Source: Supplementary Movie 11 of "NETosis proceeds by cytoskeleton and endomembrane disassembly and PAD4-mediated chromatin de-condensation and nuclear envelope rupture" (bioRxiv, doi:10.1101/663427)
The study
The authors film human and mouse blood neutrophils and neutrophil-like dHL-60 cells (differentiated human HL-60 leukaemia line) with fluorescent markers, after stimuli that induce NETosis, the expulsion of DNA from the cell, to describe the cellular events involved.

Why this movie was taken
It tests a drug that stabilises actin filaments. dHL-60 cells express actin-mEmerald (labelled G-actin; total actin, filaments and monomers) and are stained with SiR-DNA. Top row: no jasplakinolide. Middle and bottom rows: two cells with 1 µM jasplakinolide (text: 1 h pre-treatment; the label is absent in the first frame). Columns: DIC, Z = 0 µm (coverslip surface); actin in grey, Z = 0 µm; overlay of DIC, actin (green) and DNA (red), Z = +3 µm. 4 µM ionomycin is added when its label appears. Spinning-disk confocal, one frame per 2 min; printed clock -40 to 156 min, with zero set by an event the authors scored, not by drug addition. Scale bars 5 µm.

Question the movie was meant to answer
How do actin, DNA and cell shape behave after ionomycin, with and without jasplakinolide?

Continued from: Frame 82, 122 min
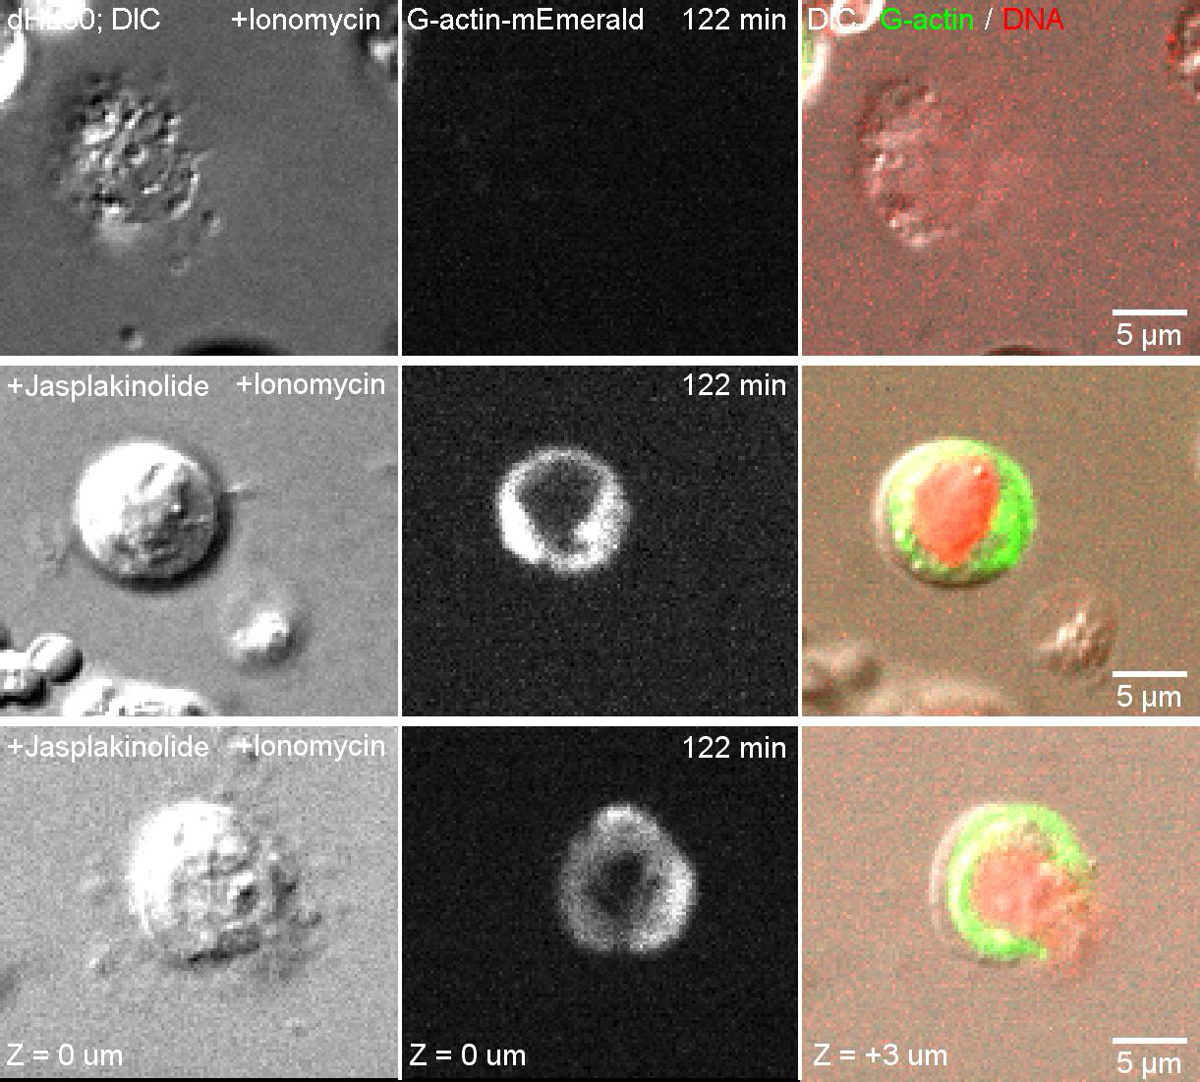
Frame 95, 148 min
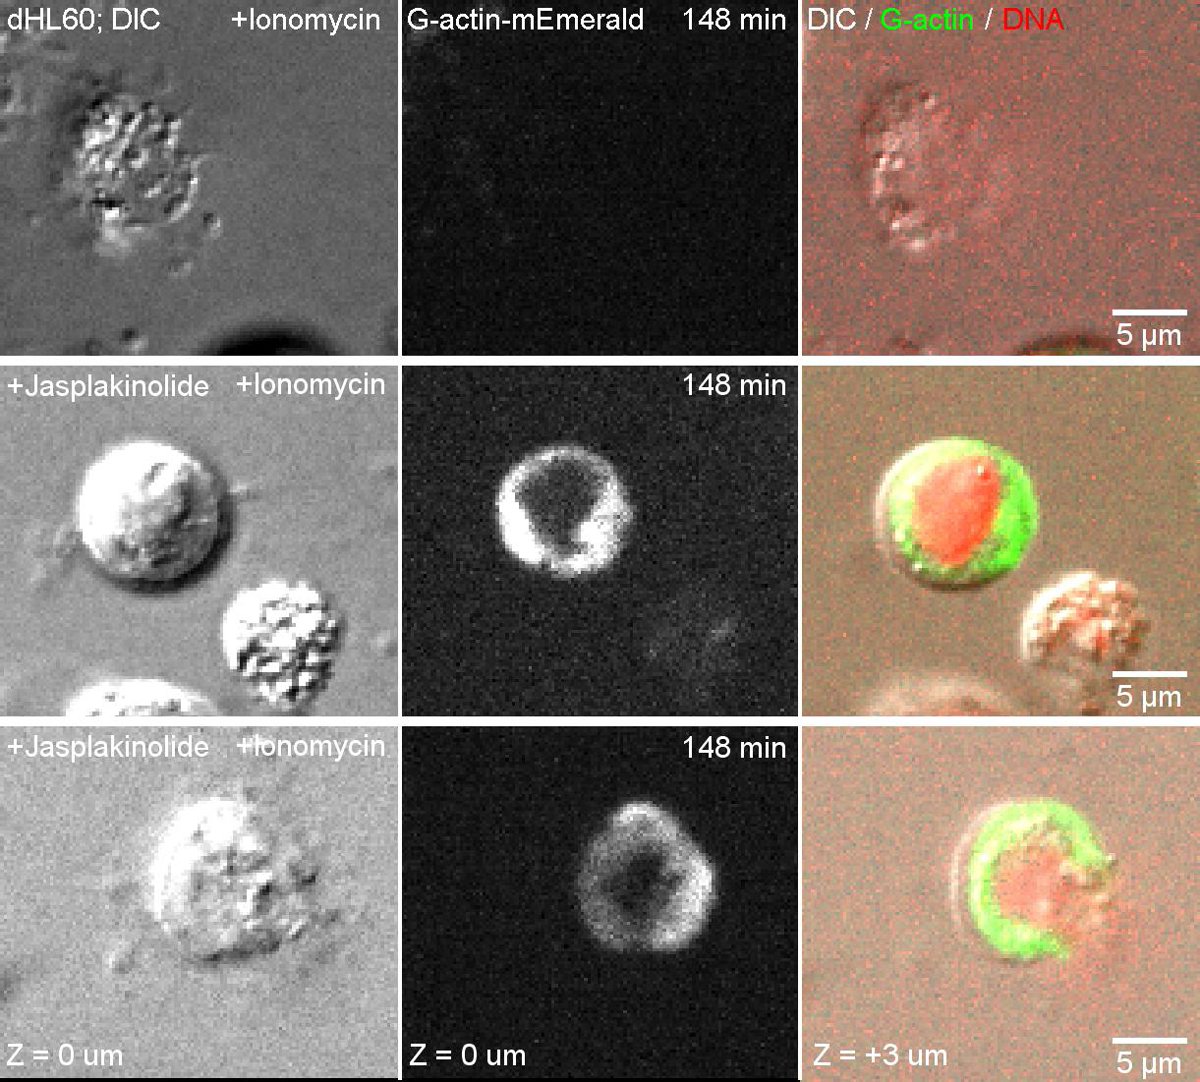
The ruptured jasplakinolide-treated cell settles into slow leakage: its actin shell persists while chromatin seeps out through the one opening. At 148 min, 46 minutes after lysis, the actin-mEmerald crescent keeps its shape and its basal signal is steady. Free monomers should have diffused out by now, so this actin is probably mostly stabilised filament. DNA dims within the shell while its plume widens outside: the share beyond the crescent's outline rises from about a fifth at 122 min to nearly a third by 146 min, reaching about 4 µm. No far-reaching NET emerges, so confinement is partial rather than complete.

The middle cell stays intact, with its actin mass and DNA wedge unchanged. Its DNA remains bright while that of both lysed cells fades, which weakens my earlier suggestion that bleaching explains some of the fading; dilution or loss of DNA is more likely, although display saturation could hide some bleaching here. The untreated remnant's chromatin haze is now barely above background.

A rough, rounded neighbour with little actin signal and patchy DNA reaches the middle cell by 144 min and shifts past it by 148 min, probably drifting.

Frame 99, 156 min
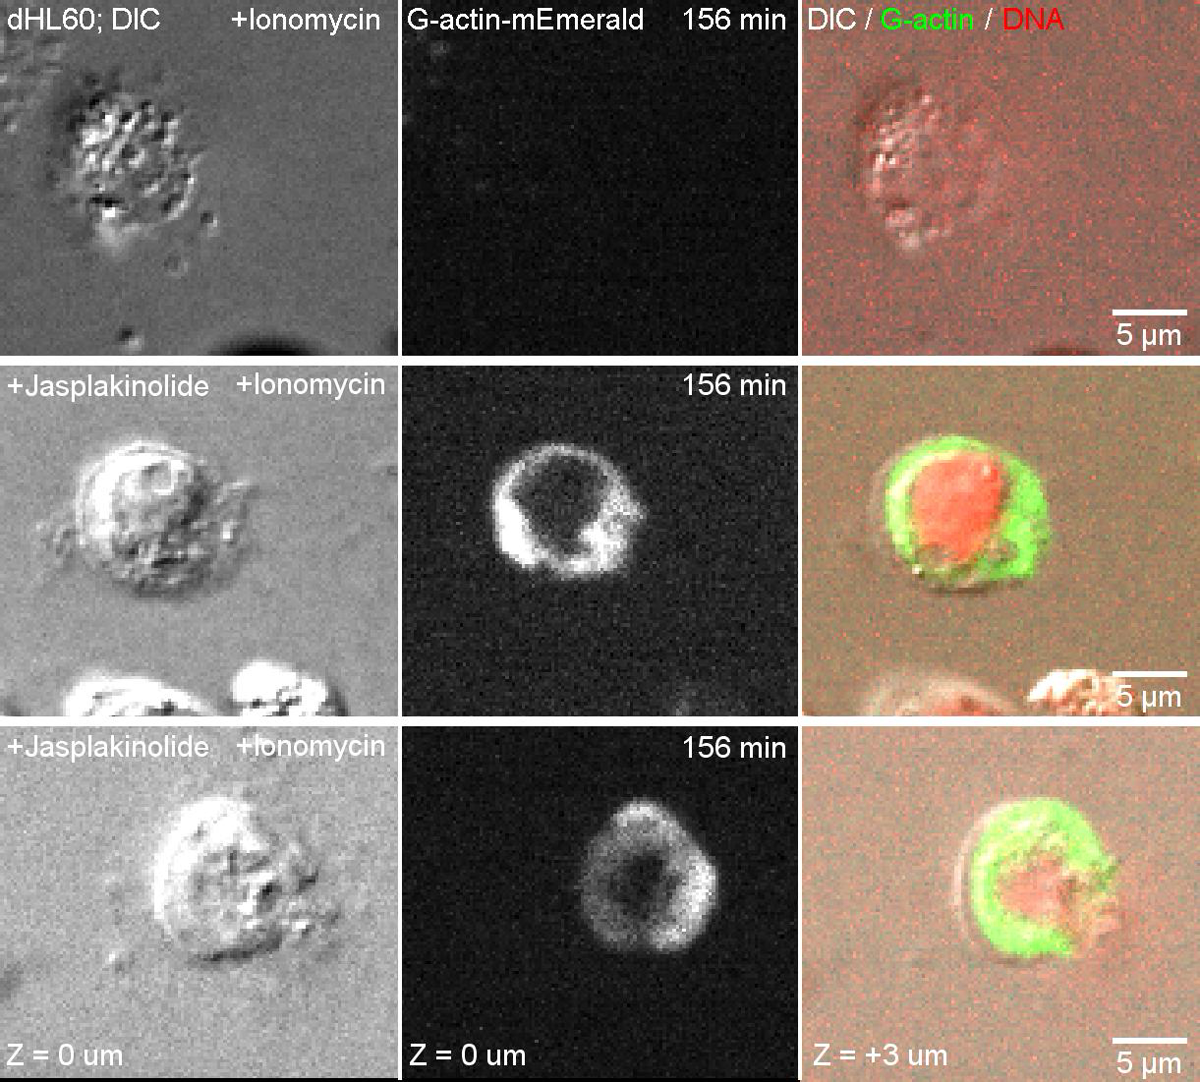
The middle jasplakinolide-treated cell finally lyses, so its long stall was a delay rather than a block. It is intact at 150 min; by 152 min its smooth DIC relief has collapsed and granular material lies along one side, as expected when the plasma membrane opens abruptly. Its actin-mEmerald shell survives with no measurable loss of basal signal, bulging toward the debris over a footprint almost a fifth larger, so most of that actin is probably stabilised filament that cannot escape as monomer.

The nucleus swells as the cell opens: its DNA cross-section grows from about 32 to 40 µm² in two minutes and turns from wedge to rounder oval. Loss of pressure from the actin mass, swelling chromatin or flattening of the opened cell could each do this. DNA still spills nowhere by 156 min. Its sharp edge and actin-poor interior suggest the nuclear envelope still holds, although poorly decondensed chromatin or the actin shell could also retain it. Plasma membrane rupture is therefore not enough for prompt DNA release here.

The other two remnants barely change: the bottom cell's actin crescent still cups fading DNA, and the untreated haze is almost gone. In these three cells, stabilised actin accompanies later lysis and confined chromatin, but so few cells cannot prove cause.

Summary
Neutrophil-like cells crawl by continually dismantling and rebuilding actin at new fronts. The untreated cell did so from -40 to -4 min, repeatedly doming and flattening, while both jasplakinolide-treated cells drew inward, stalled and kept thick actin rims. When ionomycin appeared at -2 min, the untreated cell lost its actin-rich fronts and rounded by 0 min, and small vesicles, probably shed microvesicles, appeared around it and around the treated cells. From about 28 min actin-mEmerald entered the nuclear region; the DNA region widened only after 34 min. The cell lysed between 40 and 42 min, losing over 90% of its basal actin signal, and its DNA spread past the remnant as a fading haze.

The treated cells also rounded, the bottom one by 18 min and the middle one by 56 min; their nuclei had smoothed within about 6 min. They lysed much later: the bottom cell between 100 and 102 min, the middle one between 150 and 152 min. The bottom cell lost about a quarter of its basal actin at lysis and the middle cell none measurable. Their actin shells, probably stabilised filaments, held most or all of the DNA. No far-reaching NET appeared.

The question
The movie answers this partly. Without jasplakinolide, ionomycin was followed by rounding and vesicle shedding (0 min), actin entering the nuclear region (28–40 min), then lysis with loss of actin and diffuse DNA release (42 min onward). With it, vesicles still appeared, cells still rounded and nuclei smoothed, but actin shells outlasted lysis, lysis was later, and DNA stayed bounded or leaked slowly through one opening in the shell (102–156 min). This supports actin disassembly aiding timely rupture and DNA release. It does not prove it: there are three cells, lysis time varies without the drug (an untreated dHL-60 cell in the study's Movie 12 lysed at 66–68 min), some neighbours without the drug also remained unruptured, the probe does not separate filaments from monomers, and the movie ends four minutes after the middle cell's lysis.

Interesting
1. The middle cell's plasma membrane apparently opened by 152 min and its DNA region grew by about a quarter, yet DNA stayed sharply bounded at 156 min. Membrane rupture and DNA release may be separable, with the nuclear envelope or actin shell retaining chromatin. Confidence is moderate. Lamin and membrane markers, an impermeant DNA dye and longer imaging would test this.

2. The bottom cell's DNA left through a gap in the actin shell at +3 µm, with the share outside rising from about a tenth to nearly a third, while the basal ring was nearly closed at 156 min. Stabilised cortex may set where chromatin exits, or the gap may simply mark where the membrane tore. Confidence is moderate for the gap and low for its cause. Rapid z-stacks through lysis, or laser-cutting the shell, could distinguish these.

3. As the middle cell's process was drawn in by 56 min, its nucleus changed from round to wedge-shaped beside a thick actin mass, and it became rounder again when the cell lysed. A softened nucleus may yield to contractile stress and recover when that stress is lost, perhaps altering when its envelope breaks. Confidence is low. Blebbistatin, lamin imaging and nuclear stiffness measurements would help.

